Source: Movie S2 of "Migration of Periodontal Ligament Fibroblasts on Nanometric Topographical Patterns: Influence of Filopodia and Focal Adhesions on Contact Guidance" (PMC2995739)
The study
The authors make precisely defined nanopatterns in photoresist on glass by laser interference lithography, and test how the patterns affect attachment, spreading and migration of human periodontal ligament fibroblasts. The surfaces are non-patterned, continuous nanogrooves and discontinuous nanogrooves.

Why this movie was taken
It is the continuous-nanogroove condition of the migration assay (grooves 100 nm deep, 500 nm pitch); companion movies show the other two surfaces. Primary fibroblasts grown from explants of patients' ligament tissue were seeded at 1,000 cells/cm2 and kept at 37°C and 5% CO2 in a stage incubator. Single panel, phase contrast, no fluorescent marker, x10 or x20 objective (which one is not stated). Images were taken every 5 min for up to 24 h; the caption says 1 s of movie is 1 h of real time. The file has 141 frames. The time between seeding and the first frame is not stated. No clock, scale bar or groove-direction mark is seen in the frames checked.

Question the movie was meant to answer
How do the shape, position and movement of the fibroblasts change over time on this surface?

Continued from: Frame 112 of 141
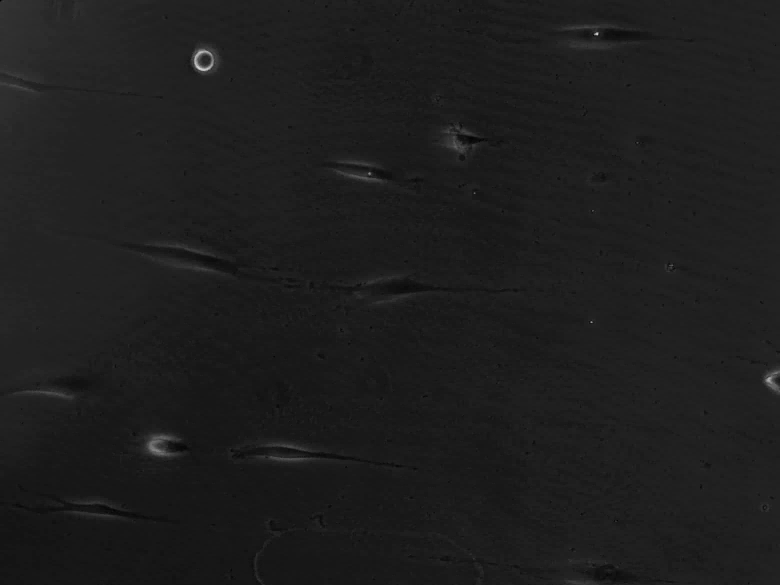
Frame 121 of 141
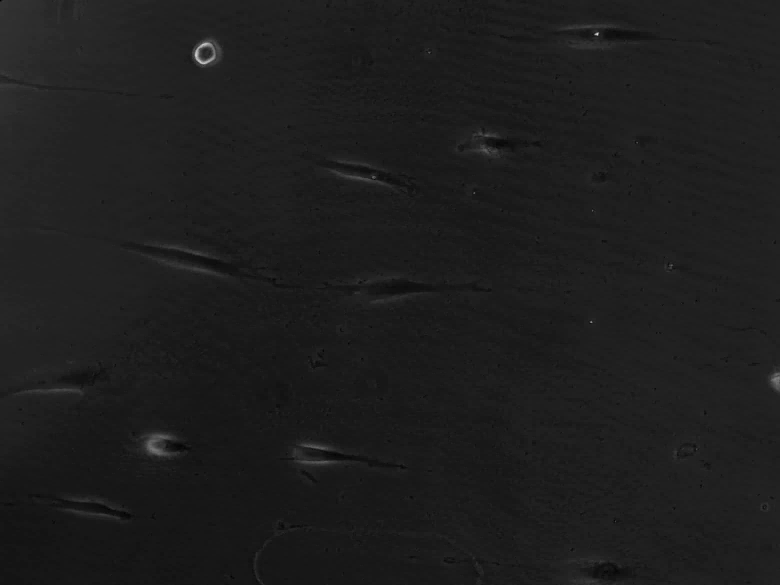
Loss of one end's grip again reverses travel along the axis. The spindle below centre, which had been edging left, holds its left end for about 30 min, then drops it within 5 min. The end recoils into a bright, blunt edge and the body shifts right, its right process still in place. Adhesions on the left probably failed under actomyosin tension, leaving the right end to hold the cell; a thin left process soon reappears.

The lower left cell sheds its long right tail late on, while its split left front becomes mainly one process, so its fork was temporary.

The upper right-central cell loses its left hold once more within 5 min, early on, and its body jumps right; it then creeps on behind a longer aligned tip, with ragged bits still stuck to it. The oblique cell stretches both ends, its right tip broadening off the axis. The central cell draws in its right tip while a thin strand still links it to the left-middle cell.

The upper sphere shifts and becomes slightly irregular without spreading, and the late attacher stays stalled. The right-edge cell creeps further out, with only a bright rim still in view.

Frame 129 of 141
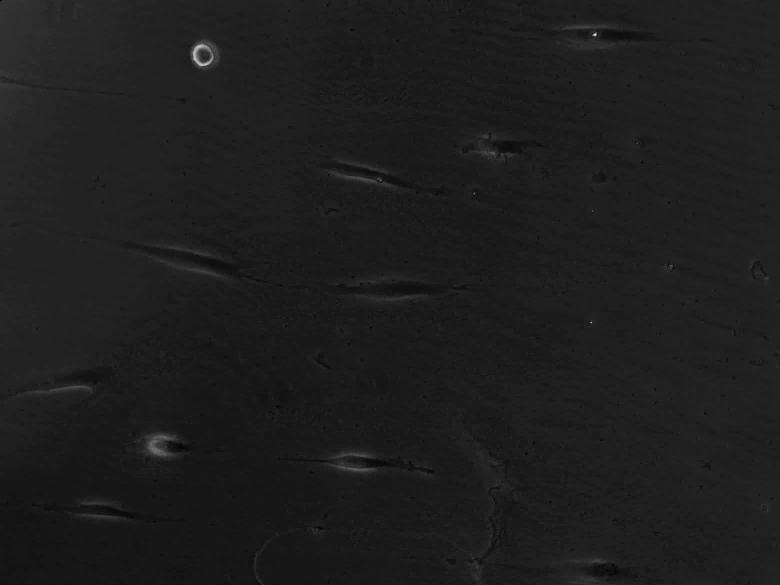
Losing a grip does not erase the axis: the lower left fibroblast collapses and re-elongates along it. It holds its left process for about 20 min, then draws it in within 5 min and bunches into a brighter mound. Over the next 20 min it flattens and extends both ends, so the right tail it had just shed is replaced. Adhesion failure under actomyosin tension followed by renewed actin protrusion would explain this sequence.

The spindle below centre confirms its reversal. Its blunt left edge narrows to a thin trailing tail as the body moves right behind an advancing right tip. The upper right-central cell shifts its body right while its tip gains little ground. The oblique cell narrows its broad right tip into a longer, still oblique process.

The central cell draws in its right tip further but remains linked to the left-middle cell. The right-edge cell has now left view. The late attacher and upper sphere remain stalled. The ragged strand ahead of the below-centre spindle appears too abruptly for a cell process and is probably drifting material.

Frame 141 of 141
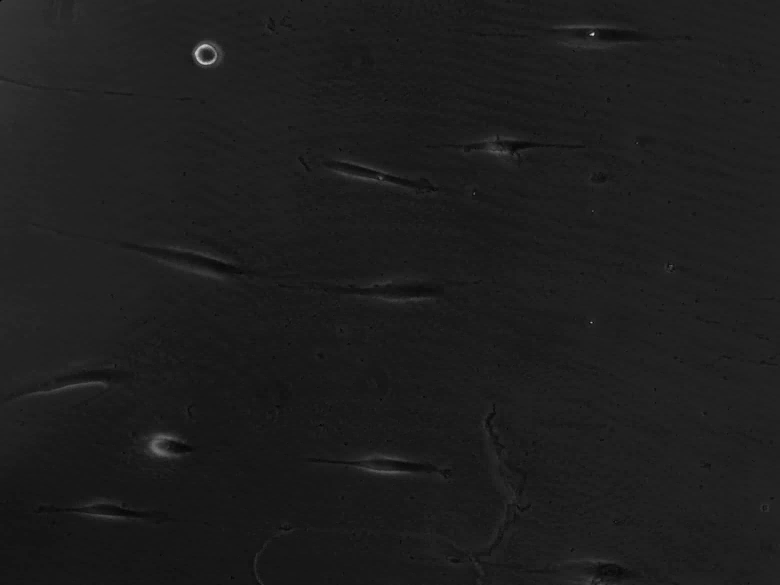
Protrusion along the shared axis rebuilds the upper right-central fibroblast. It starts compact, lengthens its right tip over about an hour, then adds a thin left process late on and ends as a long spindle, with short ragged bits, probably debris, still stuck to its sides. Renewed actin protrusion, stabilised by guided adhesions, probably explains this.

The spindle below centre keeps crawling right, its tip, body and tail shifting by similar amounts, so rear release now keeps pace with the front. The central cell loses its forked right tip, leaving a faint strand; thin strands still link it to the left-middle cell. The oblique cell's right end turns blunt, still off the axis.

The late attacher and upper sphere remain stalled after nearly 12 nominal hours. The ragged strand stays put, so it is probably lodged material rather than still drifting.

Overall, this movie supports axial guidance of protrusion and crawling without a fixed direction. In the companion movie on a non-patterned surface the fibroblasts also elongate and crawl, but in all directions, whereas on discontinuous grooves they again share one axis. The grooves are therefore the likely cue here, although their direction is unmarked.

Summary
Periodontal ligament fibroblasts grip adsorbed matrix through integrins, extend by actin polymerisation and pull with actomyosin. Here grip and pulling seem to compete along one preferred axis. Times are nominal, at 5 min per frame. Cells began at mixed stages, round to spindle; by about 1 h 40 min (frame 21) most were low spindles along a shared axis. The late attacher spread around then but soon became compact and stalled. The left pair spread almost round by about 3 h 25 min (frame 42), narrowed along the axis by about 5–6 h (frames 61–70) and ended as a curved, elongated cell. The upper sphere was still unspread at about 11 h 40 min. From about 2 h 30 min onward, cells lost one end within 5–10 min at least a dozen times, recoiled and re-extended, often travelling the opposite way. A few fronts turned oblique, and some swung back. The netlike clump on the upper right-central cell drifted in and stuck, so it is not a side protrusion. Sudden failure of one end's adhesions under actomyosin tension probably drives the reversals, although neither was labelled. Other fibroblasts are also described as migrating discontinuously, with abrupt retractions of a narrow trailing edge [PMC10881163].

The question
Largely answered. Shape: most cells changed from raised or ragged to long spindles within about 15° of one axis (frames 1, 21, 141), with temporary collapses (frames 52, 61, 95) and some oblique or stalled cells. Position: the lower left cell ended well to the left, the oblique cell to the right, and the below-centre cell went left and then partly back (frames 21, 61, 103, 141). The upper left spindle moved right early, then left out of view, trailing a long tail (frames 17, 61, 103). The central and upper right bodies hardly moved, and the left-middle one only edged right. Movement was intermittent, reversible and mostly axial: the four most mobile tracked cells ranged about 2.5 to 10 times further along the axis than across it, with no common direction. On the non-patterned surface (Movie S1) spindles and paths pointed in all directions; on discontinuous grooves (Movie S3) they again shared one axis. This supports the grooves as the cue. In carcinoma cells, aligned submicrometre ridges limit sideways adhesion growth and so orient traction [PMC5394287], which may apply here. What stays open is the groove direction, which is unmarked, and speeds, which lack a scale; few cells were followed.

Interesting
1. Cells lost polarity but recovered the axis. The below-centre cell rounded up and re-elongated without dividing (frames 61–70), and the lower left cell collapsed and re-extended similarly (121–129). Cancer cells on short adhesive stripes also round up and repolarise the opposite way, but there at the stripe's end [PMC7153896]; no such boundary is visible here. The surface, or adhesions left behind, may store the axis. Confidence: high for the behaviour, low for the mechanism. Test: image paxillin and F-actin live, and partly inhibit myosin.

2. The pulling can be seen directly. The oblique cell's tip dragged a speck on the substrate toward its body just before that tip was lost (frames 31–33), and later hauled the speck onto itself (63–64). Strong grip at both ends may also restrain travel: the upper right and central spindles stayed put, while cells that lost an end moved. The upper left cell is an exception, crawling left with its long tail still attached. Confidence: high for the pulling, low for the link to travel. Test: track many cells with traction imaging on all three surfaces.

3. The left-middle and central cells stayed near or touching end to end from about frame 52, with gaps but no clear recoil. Contact may be tolerated, or the axis may simply line up their tips. Confidence: low, because phase contrast cannot show junctions. Test: label cadherins and connexin 43, add a dye-transfer assay, and compare isolated spindles.

